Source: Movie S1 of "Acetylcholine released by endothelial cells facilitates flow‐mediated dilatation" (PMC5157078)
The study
The authors image calcium in large fields (about 150 cells) of the intact endothelium of rat arteries, to study how these cells detect and respond to fluid flow (shear stress).

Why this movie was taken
It is part of the basic description of the flow experiment. A carotid artery from a male Sprague-Dawley rat was cut open, pinned lumen side up (en face), and its endothelium loaded with the calcium indicator Cal-520/AM (brighter when calcium rises). Left panel: raw wide-field fluorescence in grey, acquired at 10 Hz, with a clock at top right; a light blue arrowhead marks one cell (Cell 8). Right panel: baseline-corrected fluorescence (F/F0) plotted over time for that cell (light blue) and for the whole field of view (red); trace scale bars 0.1 F/F0 and 60 s. A title card overlies the opening frames. Flow of 1.5 ml/min was started at about 15 s. The recording lasts about 5 min and is played at 10x speed. Image scale bar 50 µm.

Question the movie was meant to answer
What, if anything, happens to calcium in the endothelial cells when flow is applied, in a single cell and across the field?

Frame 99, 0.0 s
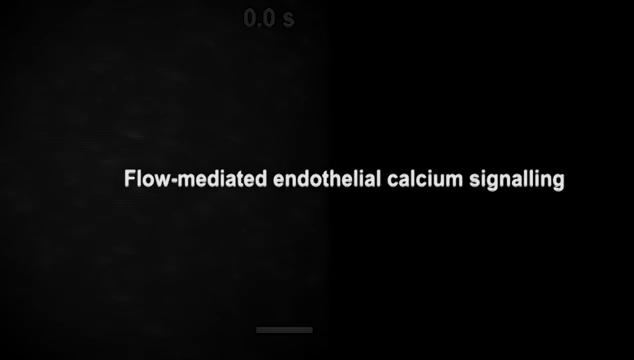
The endothelium is the single layer of flattened cells lining an artery, here a rat carotid opened so that its lumen side faces the microscope. In the living vessel these cells feel the drag of blood, and in other work several candidate sensors have been proposed, including ion channels, G-protein-coupled receptors, integrins, junctional complexes and the glycocalyx. A common output is a rise in cytosolic calcium, fed by IP3-triggered release from the endoplasmic reticulum, by entry across the plasma membrane, or by both. Calcium then drives nitric oxide synthesis and other signals that relax the underlying muscle. Cal-520 reports that calcium but cannot by itself tell its source. The experiment asks whether starting flow raises calcium, and whether one cell's behaviour matches that of about 150 neighbours still joined in their native sheet.

At 0.0 s the cells are not yet perfused, since flow begins at about 15 s, so this should be their resting state. A few faint, elongated patches, probably individual cells lying along the vessel axis, are just discernible. The field is darkened by the opening title fade, so its dimness says nothing about resting calcium, and no trace has been drawn yet.

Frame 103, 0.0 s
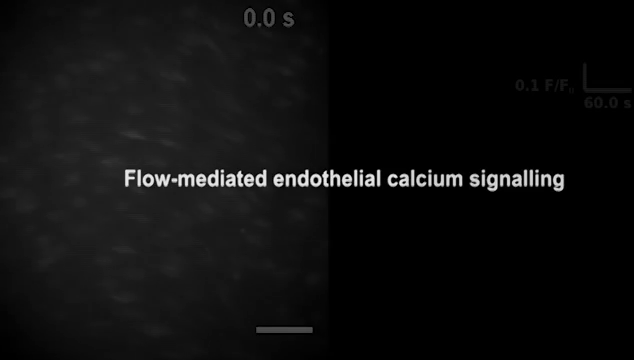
The endothelium is still at rest and has not changed: the clock stays at 0.0 s, and the apparent brightening is the title fade lifting, since the scale bar and clock brighten along with the cells. More of the sheet is now readable, as many separate, elongated patches that share roughly one orientation. That supports the earlier reading of individual cells lying along the vessel axis, the shape endothelium is known to take under sustained flow in straight arteries, and suggests the layer kept its organisation when the artery was opened.

A few cells look brighter than their neighbours. In raw fluorescence this could mean higher resting calcium, but uneven Cal-520 loading or cell thickness is just as likely, so each cell has to be compared with its own baseline.

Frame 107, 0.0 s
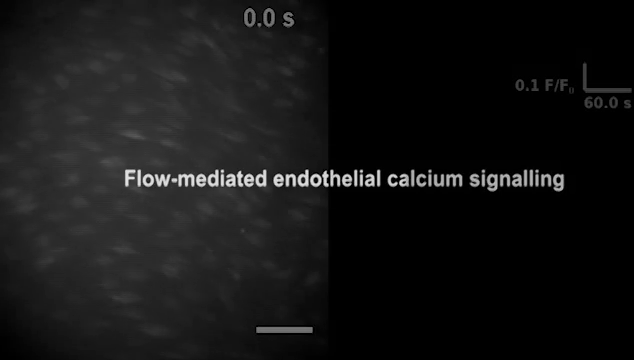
The endothelium is still in its resting, pre-flow state and no biological time has passed. The clock reads 0.0 s, and the same cells stay bright relative to their neighbours while the whole field, scale bar and clock brighten together, so this is the fade lifting and not a calcium rise.

The clearer view refines one earlier reading. The bright patches are only about 20 µm long and have dim gaps between them, yet endothelial cells in an intact sheet abut one another. Each patch is therefore probably the thick, nucleus-containing centre of a cell, where more dye lies in the light path, with the thin edges filling the gaps. Wide-field fluorescence sums through the cell's depth, so this pattern need not mean that calcium is higher there. The patches' shared orientation still indicates an aligned layer.

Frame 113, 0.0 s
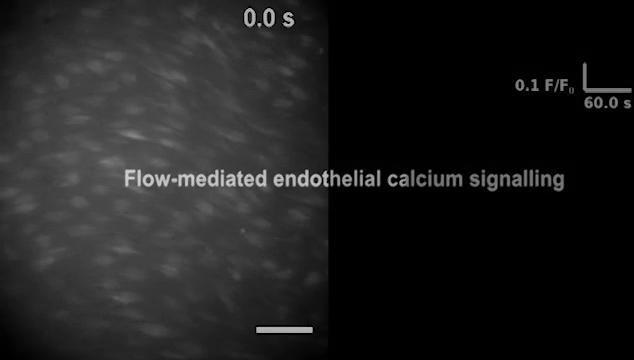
The endothelium is still in its resting state before flow, with no biological time elapsed. The clock stays at 0.0 s, and the cells keep the same positions, shapes and relative brightness while the fade lifts, so the overall brightening says nothing about calcium.

With the sheet clearer, the cells share an orientation but are not identical: some bodies are slender spindles, including the brightest one, while others are rounder. This fits the idea that the bright patches are thick cell centres, and the spread probably reflects differences in cell shape, height or focus across the opened wall. Brightness therefore still cannot rank the cells by resting calcium. Whether they are quiet or already producing spontaneous calcium events, as endothelial cells do in some other preparations, can only be judged once the clock runs, in the roughly 15 s before flow begins.

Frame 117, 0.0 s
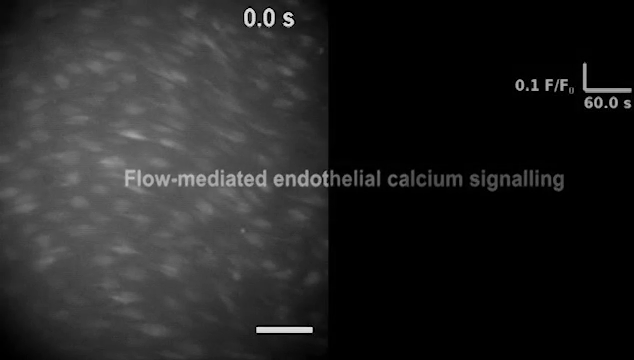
The endothelium is still at rest before flow, and no biological time has passed. The clock reads 0.0 s, and the cells brighten together with the scale bar and clock as the title fades. No cell gains brightness out of step with its neighbours, so there is no sign of a calcium event.

The clearer view adds one detail about the layer: cell orientation is shared locally but drifts across the sheet, with the cell bodies in one region tilted more steeply than those elsewhere. The artery may have been skewed slightly when it was opened and pinned, or the cells may follow a local flow direction or the folds of the wall; a still image cannot separate these. If the tilt is real, the imposed flow will not meet every cell along its long axis, one possible source of cell-to-cell differences.

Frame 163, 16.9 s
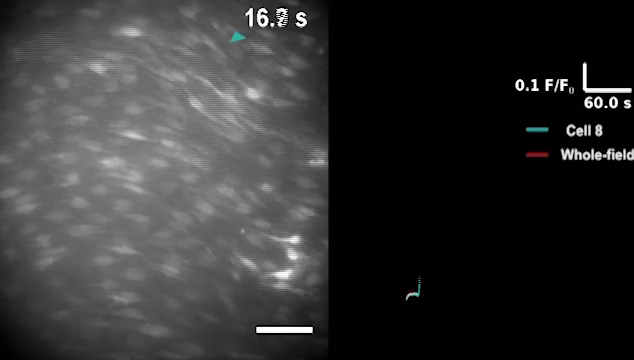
The endothelium has begun to answer flow, and a minority of cells lead, from two separate places. The sheet stayed quiet through the clear pre-flow seconds, with no cell changing by more than about 2%. Within about a second of the nominal flow start, Cal-520 rose faintly and together in a patch of neighbouring cells near one edge of the field and in one slender-group cell about 145 µm away, on the Cell 8 side. By 16.9 s the edge cluster is intensely bright, the slender group and a few scattered cells have joined, and Cell 8's trace has turned sharply upward. About a third of cell bodies are up by more than 0.15 F/F0, while most of the rest have risen only slightly. All stay in place, which argues against a focus shift.

Such a steep rise fits regenerative, IP3-triggered store release, though rapid entry could also contribute. Two simultaneous starts this far apart are hard to explain by signals passed between neighbours, so shared sensitivity or locally earlier or stronger shear is more likely; local spread may still enlarge each group. Several active cells now show long, thin extensions, supporting the idea that the resting patches were only thick cell centres.

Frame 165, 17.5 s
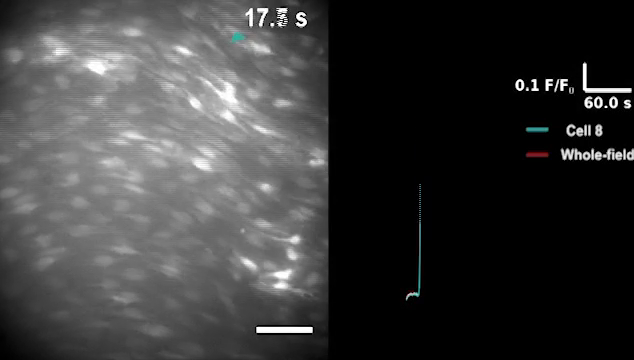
The endothelium's response is spreading by recruiting new cells at several separate sites, not as one front from either starting place. Within 0.6 s, Cal-520 brightens strongly in the slender group near Cell 8, in cells on the far side of the upper field, and in a pair nearer the middle, with dimmer cells between them. Nearly every cell body in the upper sheet has now risen by more than 0.1 F/F0, although scattered light from bright neighbours may account for the weakest rises. The far-side cells lie about 240 µm from the early cluster and 140 µm from the first slender-group cell, yet began to brighten within about a second of both. Cell-to-cell calcium waves in other tissues usually travel tens of micrometres per second, so they probably could not link these sites in time. Cells are more likely sensing flow independently with different delays, though neighbours may still recruit one another locally.

Cell 8 has climbed roughly 0.3 to 0.4 F/F0 almost vertically, supporting regenerative store release without excluding entry. The early cluster stays bright, with some of its fine extensions fading, while much of the lower sheet remains near baseline. Sensitivity or local shear may differ there.

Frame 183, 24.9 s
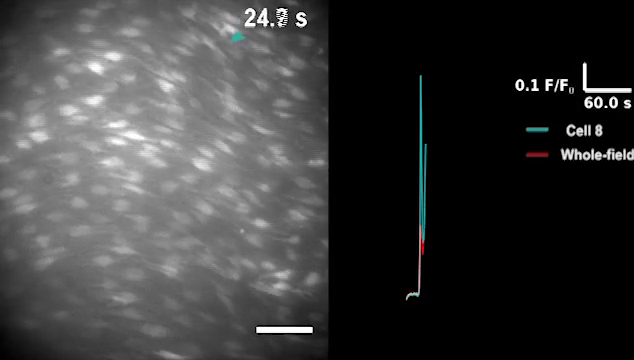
The endothelium has been recruited almost throughout and has turned that first response into repeating calcium oscillations. By about 18.4 s, some 2 to 3 s after the first rise, 97% of cell bodies were up by more than 0.1 F/F0 and about half by more than 0.3, so the early cells were leaders and not the only responders. Around 20 s a row of lower-sheet cells beside the early cluster flared, the strongest by about 1.2. Then that cluster and the slender group near Cell 8 lit again, followed by the far-side and middle cells, so the second round largely retraces the first. Cell 8 peaked near 0.8 F/F0, fell to roughly 0.2, and rebounded to about 0.55. The whole-field average rose only about 0.25 and dipped less, as expected when cells peak at different times.

Fast rises and falls fit cycles of IP3-receptor opening, calcium-dependent closing and pump clearance. Calcium entry could sustain the raised level between peaks, though incomplete clearance would also do so.

The repeated order weakens my case for independent sensing: a fast coordinating signal between cells is possible, as are stable cell-specific delays or uneven, pulsing flow. Away from that row the lower sheet still responds weakly, by about 0.2 against 0.4 in the upper sheet.

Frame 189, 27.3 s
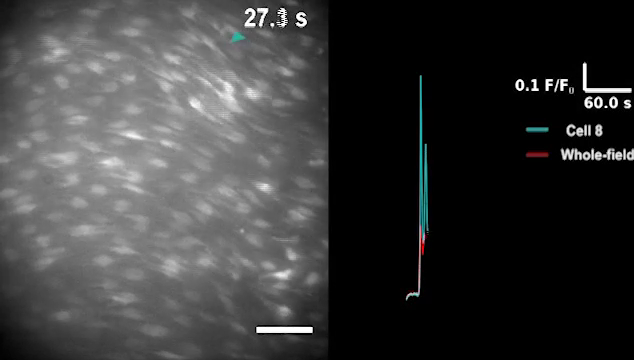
The endothelium has moved from a widely shared second round into a third, more local one, with neighbouring cells out of step. The far-side and middle cells that were bright at 24.9 s decline over about 2 s, while other far-side cells at the very margin flare near 26.5 s. Cell 8 falls from about 0.55 to about 0.25 F/F0, still above its pre-flow level, just as slender cells some 45 µm away surge. The early cluster also re-lights.

The slender group lights as a small sequence: one site brightens faintly, one long cell flares, and cells 20 to 35 µm away peak within about a second. That is a few tens of micrometres per second or faster, too coarsely sampled to fix, and in the range of the 43 µm per second measured for acetylcholine-evoked calcium waves in rat carotid endothelium [PMC4836367]. IP3 or calcium passing through gap junctions, or released ATP, could probably carry it here, though neighbours with similar delays would look the same. Such staggering makes uneven, pulsing flow a weaker explanation for the oscillations; each cell's own store-release cycle, with local coupling, fits better.

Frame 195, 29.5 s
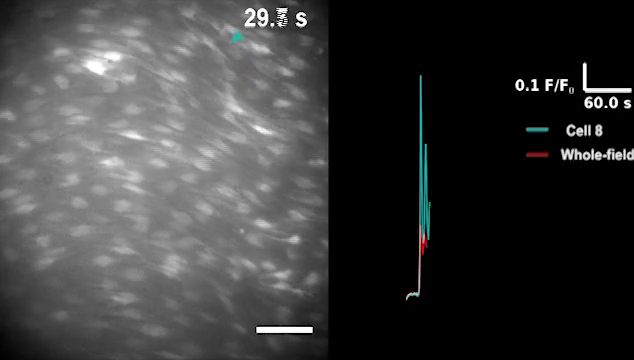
The endothelium keeps oscillating, with local activity passing through groups of neighbours while the field average drifts down. In the slender group the long cells that flared at 27.3 s fade, and Cal-520 brightens successively in cells farther along, the last about 45 µm away and brightest at 29.5 s. That again gives roughly 20 µm per second, strengthening the case for cell-to-cell coupling, although ordered delays could mimic it. On the far side of the upper field, the marginal cells dim and two cells about 40 µm away flare intensely within about 1.5 s. In the early cluster a single cell with a long process peaks near 28.5 s and is already fading.

Cell 8 bottoms near 0.2 F/F0 and climbs past 0.3, its third rise, about 6 s after the last. Its first two peaks shrank from about 0.8 to 0.55; partly emptied stores or waning IP3 would probably explain that. The average has slipped to just under 0.2, still well above rest, as fewer cells peak together. Repeated partial recovery suggests pumps are refilling stores between releases, perhaps helped by calcium entry.

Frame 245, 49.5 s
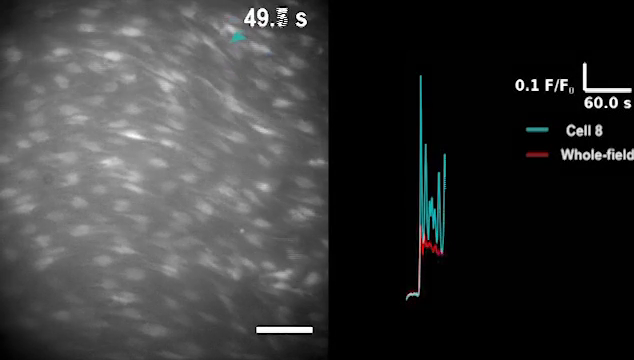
The endothelium has settled into sustained, asynchronous oscillation, and Cell 8 shows that the spikes are not simply running down. After a run of three small, closely spaced peaks of roughly 0.3 to 0.35 F/F0, Cell 8 recovers to about 0.45 and then 0.5, the last two some 7 s apart. That corrects my suggestion that the first decline reflected emptying stores or waning IP3: any such loss must be reversible. Stores probably refill between releases, through SERCA pumps and perhaps calcium entry, although a stronger stimulus could also enlarge later spikes.

Activity still comes as brief local episodes. The early cluster flares again, two adjoining central cells light in succession, and a cell with long extensions peaks about 1.5 s before slender cells roughly 30 µm away. The same cell now trails the long slender cell by nearly 2 s, against about 0.3 s in the round near 27 s. Local coupling remains possible, but these neighbours are not held to a fixed delay.

By 49.5 s few cells are intensely bright, yet the field average remains near 0.15, above rest. Out-of-phase spikes and raised calcium between them probably both contribute.

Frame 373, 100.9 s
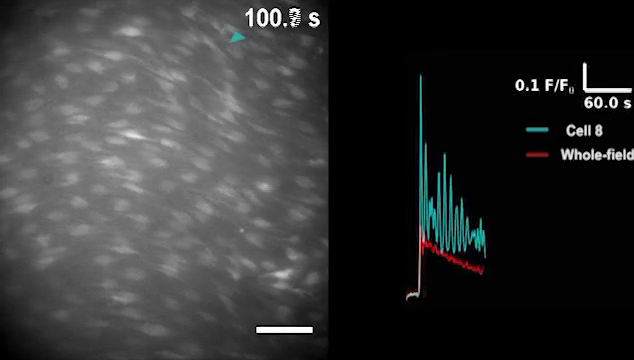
The endothelium is partly adapting: its shared calcium elevation wanes although local signalling continues. The field average falls smoothly from about 0.15 to just under 0.1 F/F0, still above rest. Waning IP3, receptor desensitisation or reduced calcium entry could cause this; bleaching or dye loss may contribute. The early cluster, slender group and far-side cells still flare within seconds of one another, so these cells keep responding.

Cell 8 first oscillates more regularly, roughly every 7 to 8 s, its peaks shrinking from about 0.5 to 0.3 while its troughs stay near 0.16. It then switches to small, faster, irregular fluctuations around 0.2. The steady troughs suggest a balance between calcium supply and clearance, and argue against uniform signal loss alone. The smaller spikes probably reflect partial store release before full recovery, or release sites losing synchrony; overlapping light from neighbours is another possibility. The recovery at 49.5 s was therefore temporary, and a slower decline in spike size does follow.

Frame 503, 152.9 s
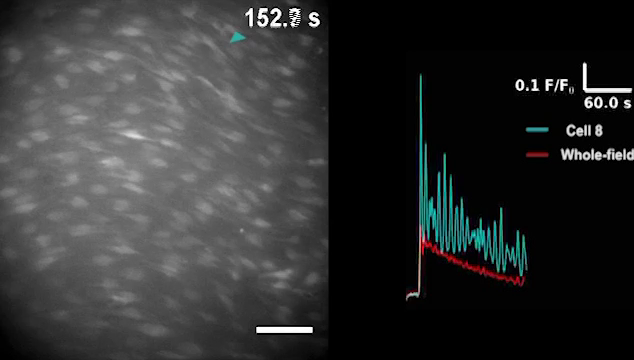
The endothelium is losing more of its flow-induced calcium elevation while its oscillators keep running. The whole-field average halves, from just under 0.1 to about 0.05 F/F0, still above rest. Cell 8's troughs also sink, from about 0.16 to roughly 0.07, so the steady troughs I noted at 100.9 s did not last. Fading IP3 production or calcium entry would lower the floor. Bleaching or dye loss contributes too: about a third of lower-sheet cell bodies are now more than 2% dimmer than before flow, which a return to resting calcium alone would not produce.

Cell 8 recovers from its small, irregular phase: its peaks regrow to about 0.32 near 120 s, then reach about 0.2 to 0.25, again some 8 s apart. Its release sites probably resynchronised, so the irregularity was not exhaustion. A similar period despite smaller spikes suggests that refilling and receptor recovery still set the pace.

In the latest round a cell beside the early cluster flares, then the cluster, then far-side and upper-middle cells within about 6 s, before the sheet quietens. This resembles the order at 24.9 s, but cluster and far-side cells have kept no fixed lag in the rounds between, and individual cells repeat at different intervals of about 5.5 to 8 s. The resemblance is therefore probably a passing alignment.

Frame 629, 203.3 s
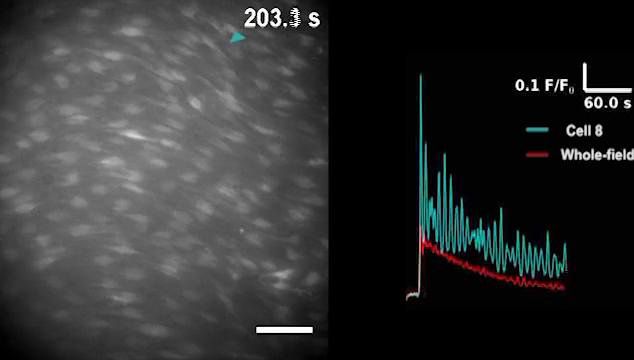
The endothelium is approaching a low plateau of flow-driven calcium rather than returning to silence. The field average slips from about 0.05 to about 0.03 F/F0, much more slowly than before, and Cell 8's troughs hold near 0.07. Its floor has thus stopped falling, so clearance and calcium supply are probably near balance again in this cell. Dye loss still pulls on the average, since most lower-sheet cells now sit a few per cent below their pre-flow fluorescence.

Cell 8 keeps spiking every 7 to 8 s, mostly to 0.15 to 0.25. Near 198 s it makes only a small, incomplete rise, delaying its next full spike, to about 0.19, until roughly 202 s. Its release sites probably had not recovered enough to fire together.

In the slender group a long cell flares near 190, 196 and 201.5 s. A rounder neighbour peaks with it the first time, about 0.7 s later the next, and 1.6 s later the third; one cycle earlier the rounder cell had led. The long cell repeats about every 5.8 s and its neighbour about every 6.6 s, so they are sliding past each other, which argues against a wave handed from one to the other each cycle. Cell 8 is low at the flare near 196 s but rising at the next, so nearby cells still run their own oscillators.

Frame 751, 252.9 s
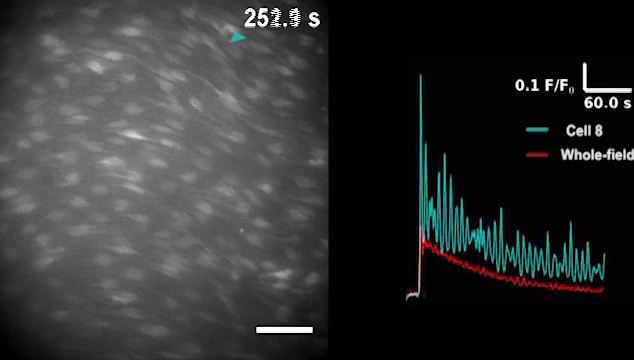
The endothelium is close to a steady state in which roughly a third of its cells keep oscillating within a sheet whose average is nearly at rest. The field average slips only from about 0.03 to 0.02 F/F0, while Cell 8 still reaches about 0.27 near 209 s, higher than most of its recent spikes. Its release machinery is therefore intact, and the average conceals it. Its troughs sink to about 0.05, so I was premature to say its floor had stopped falling, though dye loss of this size could account for the difference.

After spikes of roughly 0.15 to 0.2 about 7 to 8 s apart, Cell 8 makes only small humps near 0.1 from about 236 s, dips near 250 s, then rises steeply. This second lapse and recovery suggests it sits near the threshold for regenerative release, where weak IP3 drive or incomplete recovery probably leaves some releases local.

Cells around the early cluster, a long slender cell and a far-side cell flare within about 6 s. The slender cell peaks while Cell 8 is low, so their oscillators remain separate.

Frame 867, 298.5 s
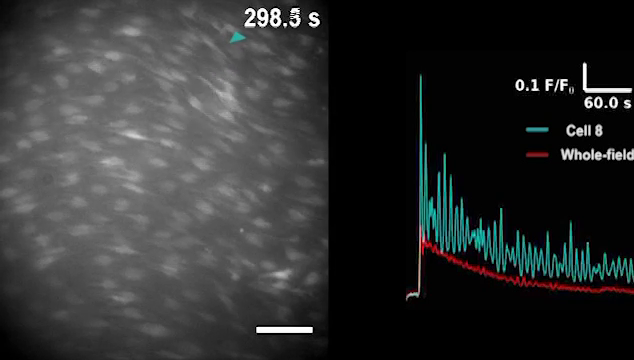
The endothelium ends the recording with weak but regular calcium oscillations in a minority of cells, over a sheet close to rest. The spike Cell 8 had begun at 252.9 s reached about 0.15 F/F0, and the cell then settled into rises to about 0.12, roughly 8 s apart, from troughs near 0.06. Its release machinery therefore resumed a steady rhythm at low amplitude, suggesting that refilling and receptor recovery still set the timing while less calcium is released per cycle. The field average is nearly flat at about 0.02, so most of the slow decline is over. About three in ten cell bodies now glow more than 2% below their pre-flow level, a sign of bleaching or dye loss, so a little remaining calcium elevation may be hidden. The traces run off the panel near 291 s.

The slender group is bright near 291 s and again at 298.5 s. In between, a cell beside the early cluster and a far-side cell some 250 µm away flare together near 296 s, and the cluster follows within about a second. The far-side cell thus no longer trails the cluster as it did at 152.9 s, which again favours oscillators that drift in phase over a fixed field-wide order. With flow never stopped, the movie cannot show whether flow is still needed.

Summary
The carotid endothelium converts the onset of flow into a calcium signal that starts in a few cells, spreads to nearly all within about 3 s, and becomes repeated oscillation. Cells were quiet before flow (about 15 s). Near 16 s a cluster at one edge and a slender-group cell about 145 µm away rose together; by 17.5 s recruitment had appeared at separate sites, and by 18.4 s 97% of cell bodies were up by more than 0.1 F/F0. The lower sheet away from the cluster responded least. Cell 8 peaked near 0.8 F/F0 and the field average near 0.25. A shared second round followed at about 24.9 s. From about 27 s neighbouring cells fell out of step.

Cell 8 then spiked roughly every 7 to 8 s, with lapses and recoveries, its peaks shrinking to about 0.12 by 291 s. About a third of cells still spiked at the end, while the average fell smoothly to about 0.02. The steep spikes fit regenerative IP3-triggered store release and pump clearance, possibly helped by calcium entry. In rat carotid endothelium, acetylcholine-evoked signals do come from an IP3-sensitive store [PMC4836367], but this movie did not test the source. The decline probably reflects adaptation plus dye loss, since many quiet cells ended a few per cent below their pre-flow fluorescence.

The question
When flow starts, calcium rises abruptly in Cell 8 and on average across the field, then follows different courses: repeated spikes in the cell, but an early peak with a small rebound and then slow decay in the average. The averaged trace hides the oscillations because cells fire out of step. The movie shows this clearly: quiet before flow, onset at 16 to 18.4 s, oscillation from 24.9 s, decline to 298.5 s.

It answers only partly whether shear itself is the cause. Timing is strong evidence for a link, but pressure, fresh solution or washed-away ATP could contribute. There is one artery, no stop-flow step, and the final average elevation is comparable to the small drift before flow. A companion carotid recording helps: with the muscarinic blocker atropine, flow started but no measured cell rose by 0.15, against about 80% in its control. Flow, pressure and fresh solution are therefore not enough without muscarinic receptors, which suggests acetylcholine as an intermediate. That recording also dimmed by about 6% over some 90 s without spikes, supporting dye loss.

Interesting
1. Spike interval is preserved while spike size falls. In 56 regularly spiking cell bodies, late spikes were about a third of early ones, yet intervals lengthened only about 14% (typical interval 7 s, range about 5.4 to 8.2 s). Store refilling or receptor recovery may set the timing separately from the amount released. Fairly sure of the pattern, although dye loss and shared light affect sizes; unsure of the cause. Partly inhibit SERCA, IP3 receptors or calcium entry.

2. The early cluster and a slender-group cell respond first, together, and both sites keep flaring to the end. They may be specialised, sensitive cells, or may sit where shear is higher. Clusters of cells with similar acetylcholine sensitivity are known in this endothelium [PMC4836367]. Fairly sure they lead and recur. Repeat flow, reverse its direction and map local shear; apply a low dose of acetylcholine to see whether the same cells lead.

3. Neighbours in the slender group light in sequence early on (27.3 to 29.5 s), but their lags later drift because each cell keeps its own period. Across the field, spike timing is linked mainly between cells within about 25 µm, where shared light also contributes, and is at chance beyond about 40 µm. Weak, short-range coupling between largely independent oscillators could explain both. Moderate confidence in the independence, low in the coupling. Release IP3 in one cell by uncaging, with and without gap-junction block or apyrase.

